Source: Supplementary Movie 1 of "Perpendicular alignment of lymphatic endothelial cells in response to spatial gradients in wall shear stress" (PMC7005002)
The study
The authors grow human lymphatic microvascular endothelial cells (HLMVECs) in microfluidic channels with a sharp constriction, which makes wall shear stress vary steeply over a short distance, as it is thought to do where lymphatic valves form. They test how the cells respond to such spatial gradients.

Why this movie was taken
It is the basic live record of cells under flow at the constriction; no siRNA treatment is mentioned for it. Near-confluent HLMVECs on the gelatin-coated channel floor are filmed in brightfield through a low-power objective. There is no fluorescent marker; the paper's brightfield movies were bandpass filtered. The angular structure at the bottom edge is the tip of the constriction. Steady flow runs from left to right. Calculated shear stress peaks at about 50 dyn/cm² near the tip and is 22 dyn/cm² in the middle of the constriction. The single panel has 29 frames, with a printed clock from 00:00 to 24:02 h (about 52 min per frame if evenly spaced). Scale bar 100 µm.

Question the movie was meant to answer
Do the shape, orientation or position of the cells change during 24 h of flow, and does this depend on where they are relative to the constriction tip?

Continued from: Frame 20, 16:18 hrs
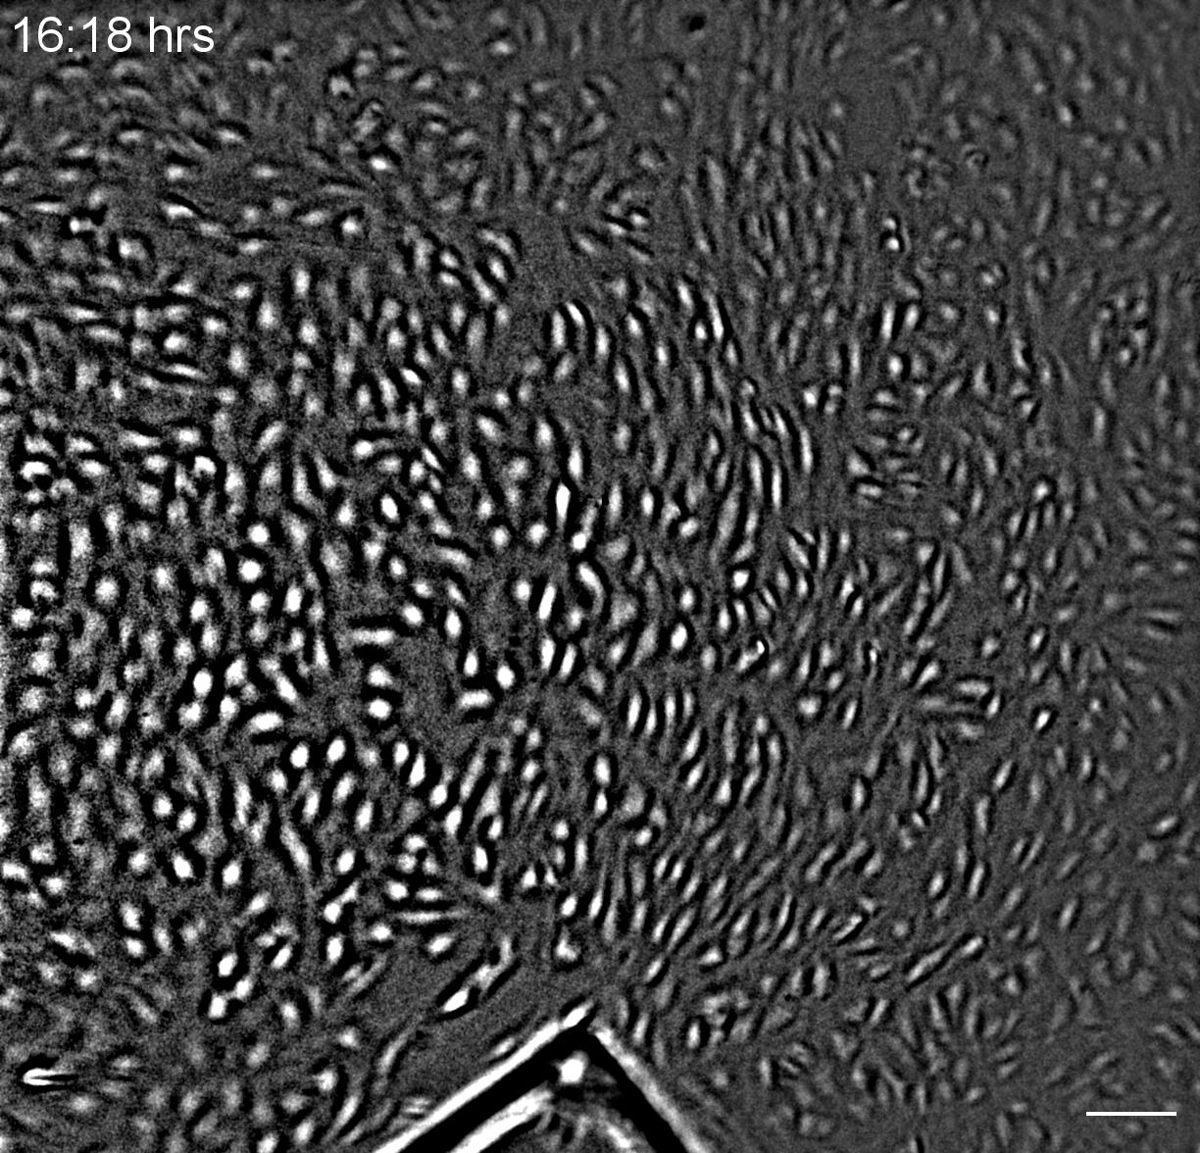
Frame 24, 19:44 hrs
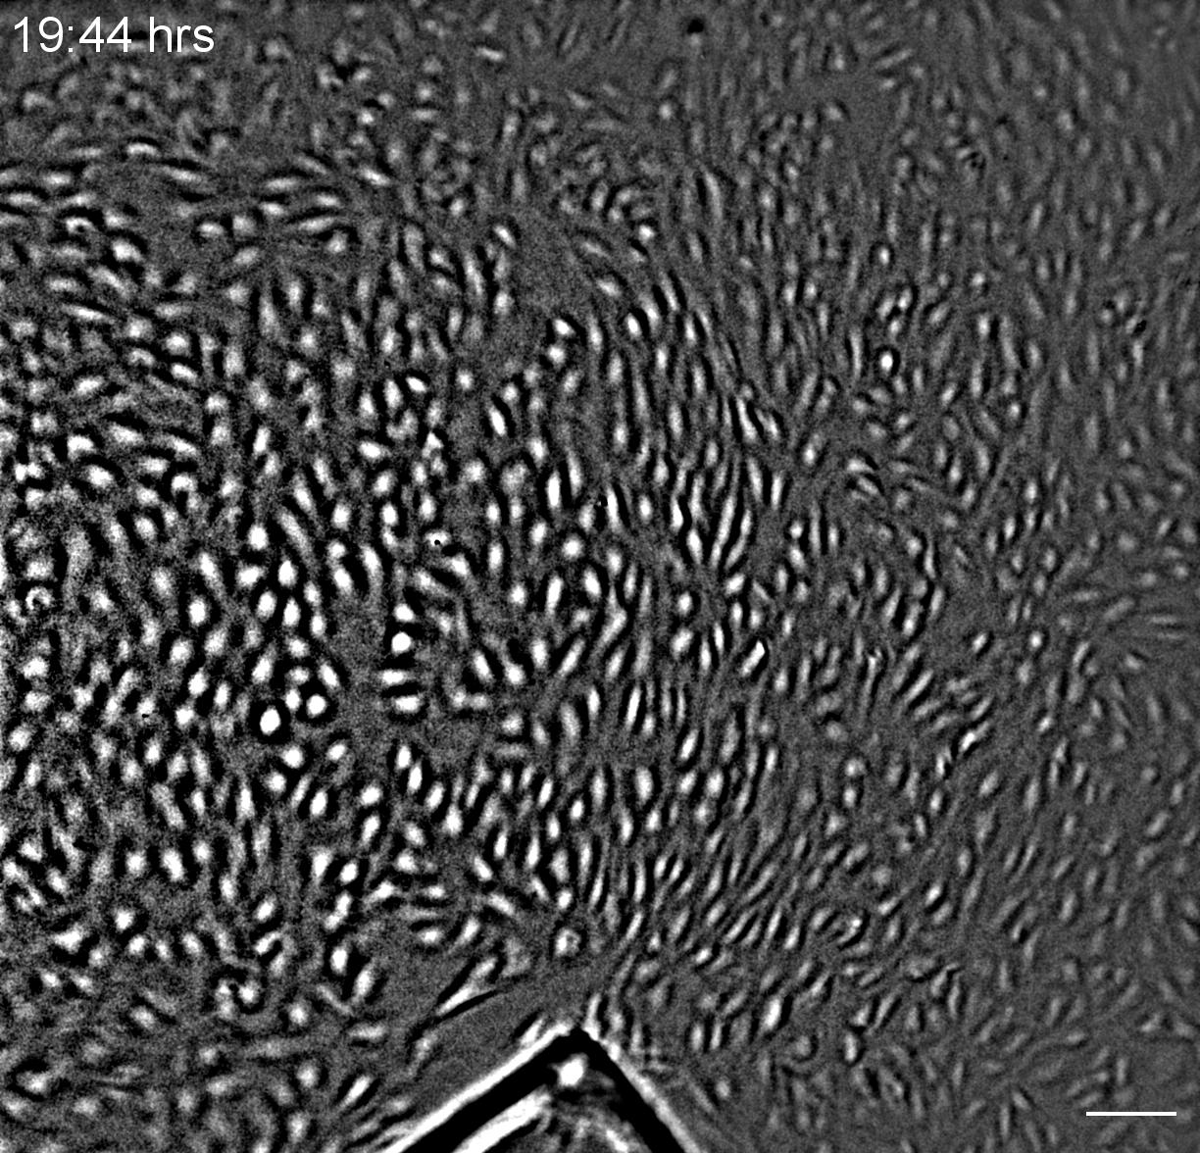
The monolayer is now closing its upstream patch by local crawling or pulling, while cross-flow order goes on strengthening over a wide band. The short stack of flow-aligned centres on the patch's upstream rim advances downstream, one centre by about 17 µm and its partner by about 33 µm, still moving at 19:44. Slanted centres crowd in from the side away from the tip, so only a narrowed space remains. Cells farther upstream do not follow, and a new gap opens behind the stack, so space is shifted as well as filled. This weakens my earlier suggestion of failed closure.

Two neighbouring centres upstream of that gap round up and brighten one after the other. Pre-division rounding or loosening from the floor are both possible; no daughters are visible.

Steep cross-flow ranks persist above and downstream of the tip, and far downstream about three-quarters of elongated centres now lie close to perpendicular. Far upstream and away from the tip, cells still lie mostly along the flow, no more strongly than before. Position-dependent orientation strengthens because the cross-flow region grows, while net creep of the sheet has nearly ceased. The floor beside the upstream wall stays sparse, and its bordering centres become longer and thinner.

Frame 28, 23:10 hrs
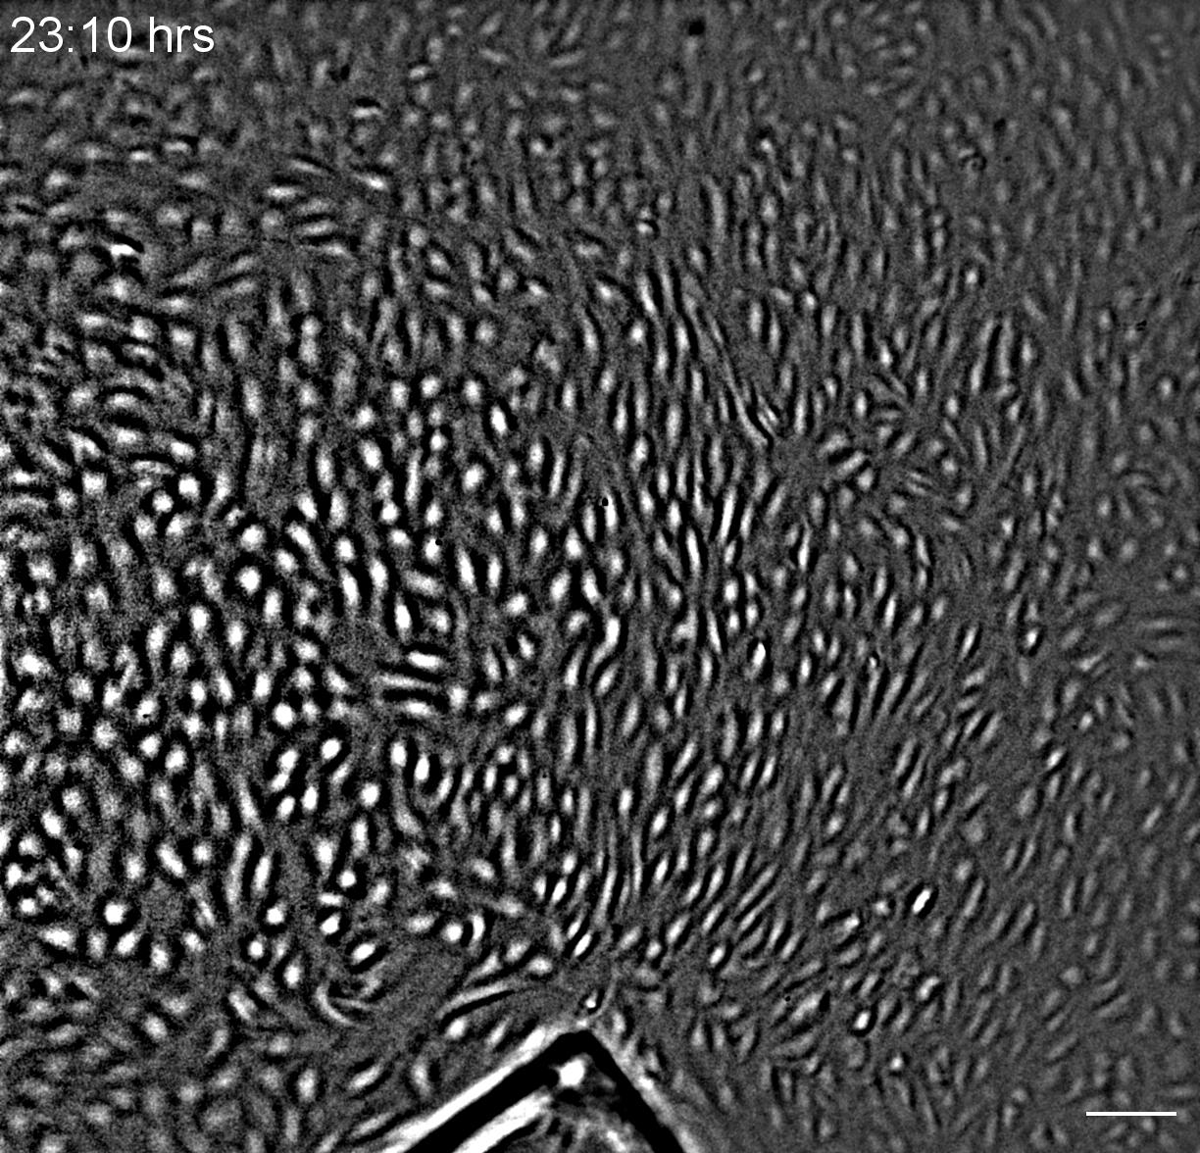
The monolayer keeps strengthening its cross-flow order while local groups reorganise, so a lasting position-dependent pattern does not mean the cells have stopped moving. Above the tip, about nine in ten elongated centres now lie within 30° of perpendicular, and they are longer and thinner than at the start. At the former upstream patch, a round centre lengthens along the flow by 21:27 and joins the two already there; all three then elongate beside a comb of cross-flow neighbours. Such a sharp turn within a few cell widths suggests that packing and junctional pulling matter alongside shear.

Of the two rounded centres, one stays bright until 21:27, then dims and becomes oval without a clear daughter pair, so rounding and respreading fits better than division.

Beside the upstream wall, distinct centres reappear close to the tip and long, curved ones border the remaining gap. That depletion is therefore partly reversible, by crawling or by flattened cells thickening again. Far upstream and away from the tip, most elongated centres still lie along the flow without lengthening, so the change in shape, like that in orientation, is confined to part of the sheet.

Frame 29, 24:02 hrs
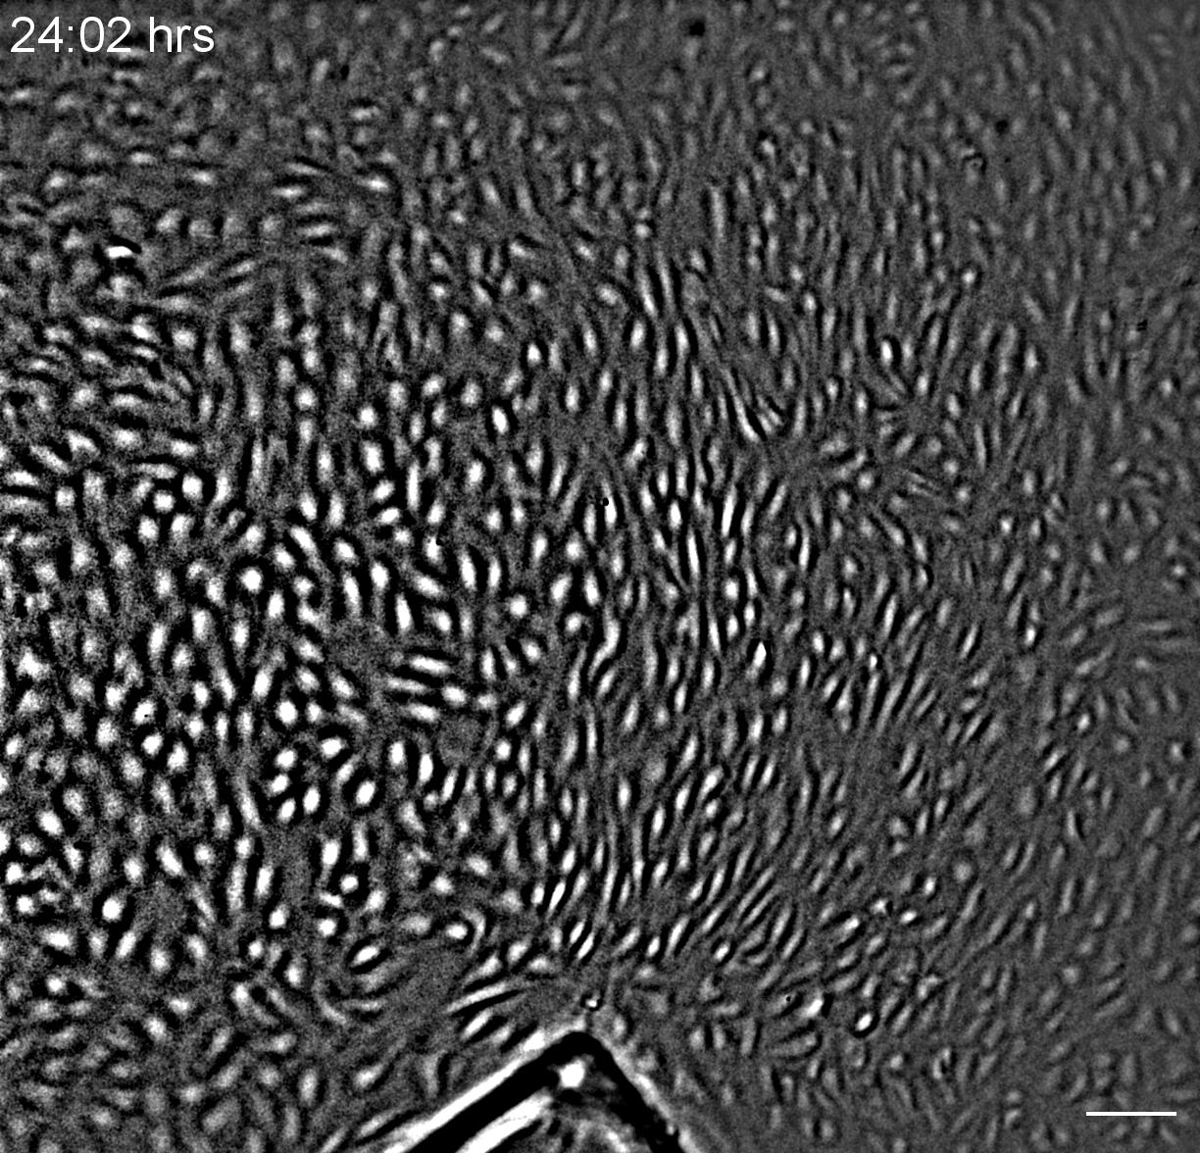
The monolayer ends the 24 h still exchanging neighbours within a largely held pattern. At the former upstream patch, the three flow-aligned centres barely move while a fourth, just downstream, lengthens slightly along a slant. Beside them a gap roughly 50 µm wide becomes clear as nearby centres shift aside, so space is again being passed around, probably by crawling and junctional pulling, rather than finally closed. Just upstream, one slanted centre turns toward the flow while a round neighbour lengthens across it, so cells a few widths apart still respond differently.

Steep ranks persist above and downstream of the tip, and beside the upstream wall curved centres still border a sparse strip.

Over the day, the share of elongated centres standing close to perpendicular rises from about half to nine-tenths above the tip, and to about three-quarters well downstream, while far-upstream cells stay mixed or along the flow. The sheet also crept some 30 µm upstream, mostly in the first half of the day. Position clearly matters, but this movie alone, without a no-flow control or visible junctions, cannot separate shear magnitude, its gradient and neighbour coupling.

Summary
HLMVECs form a sheet that creeps against the flow and remodels cell by cell, presumably through shear sensing, actin remodelling and junctional pulling, none of which is visible here. At 00:00 their thick centres are mostly stubby and locally mixed in direction, with transverse groups already present. By 3.4 h most tracked centres have shifted upstream (median about 9 µm), some above and downstream of the tip have elongated and slanted, and the floor beside the upstream wall near the tip has thinned out. By 06:52 many centres near the tip stand across the flow, and an upstream patch has opened. From 09:26 to 12:52 one cell crosses that patch against the flow, and cross-flow ranks sharpen near the tip and well away from it. By 16:18 the order has spread upstream and the creep has slowed; by 19:44 the band is broader still and neighbours crowd into the patch, although new gaps open nearby. At 24:02 slender cross-flow centres occupy a wide band above and downstream of the tip, while cells keep changing places and distinct centres have partly returned beside the upstream wall.

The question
Largely answered for what changes, not for why. Above the tip, elongated centres within 30° of perpendicular rise from about half (00:00) to nine-tenths (24:02), and the typical length-to-width ratio from about 1.8 to 2.6; downstream the change is similar but weaker. Far upstream, cells stay mixed or lie along the flow and do not lengthen. Position shifts too: the sheet moves about 30 µm upstream, mostly before 13 h, without clear accumulation at the tip. In other work, lymphatic endothelial cells turn perpendicular above a shear threshold and, when confluent, migrate against flow in shear gradients (PMC13731646), which fits. However, cross-flow order also appears away from peak shear, and some existed at 00:00. Without a no-flow control or visible junctions, the movie cannot show whether shear magnitude, its gradient, crowding or neighbour coupling causes the pattern.

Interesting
1. By 24:02 the cross-flow centres fan out above and downstream of the tip: nearly upright above it, leaning about 27° downstream beyond it. The upstream side does not mirror this and stays more mixed. Cells may orient across local streamlines or along lines of equal shear; the fan is well supported, its cause a guess. Test: compare segmented orientations with computed flow and gradient maps, in constricted, straight and no-flow channels.

2. The sheet creeps upstream at nearly 3 µm/h at first and almost stops after 16 h, as cross-flow order rises; one cell crawls nearly 50 µm the same way (09:26 to 12:52). Polarity against flow could drive both, though the single cell may simply be seeking space. The movement is fairly certain; its cause is not. Test: track labelled nuclei and Golgi, reverse the flow, and inhibit FAK or disrupt VE-cadherin.

3. Centres thin out beside the upstream wall, near the tip, and partly return by the end. Cells might leave, or flatten and thicken again; confidence is low because thin cytoplasm is invisible and few cells are involved. Test: image nuclei, membrane and VE-cadherin there, collect detached cells, and repeat with a rounded tip.

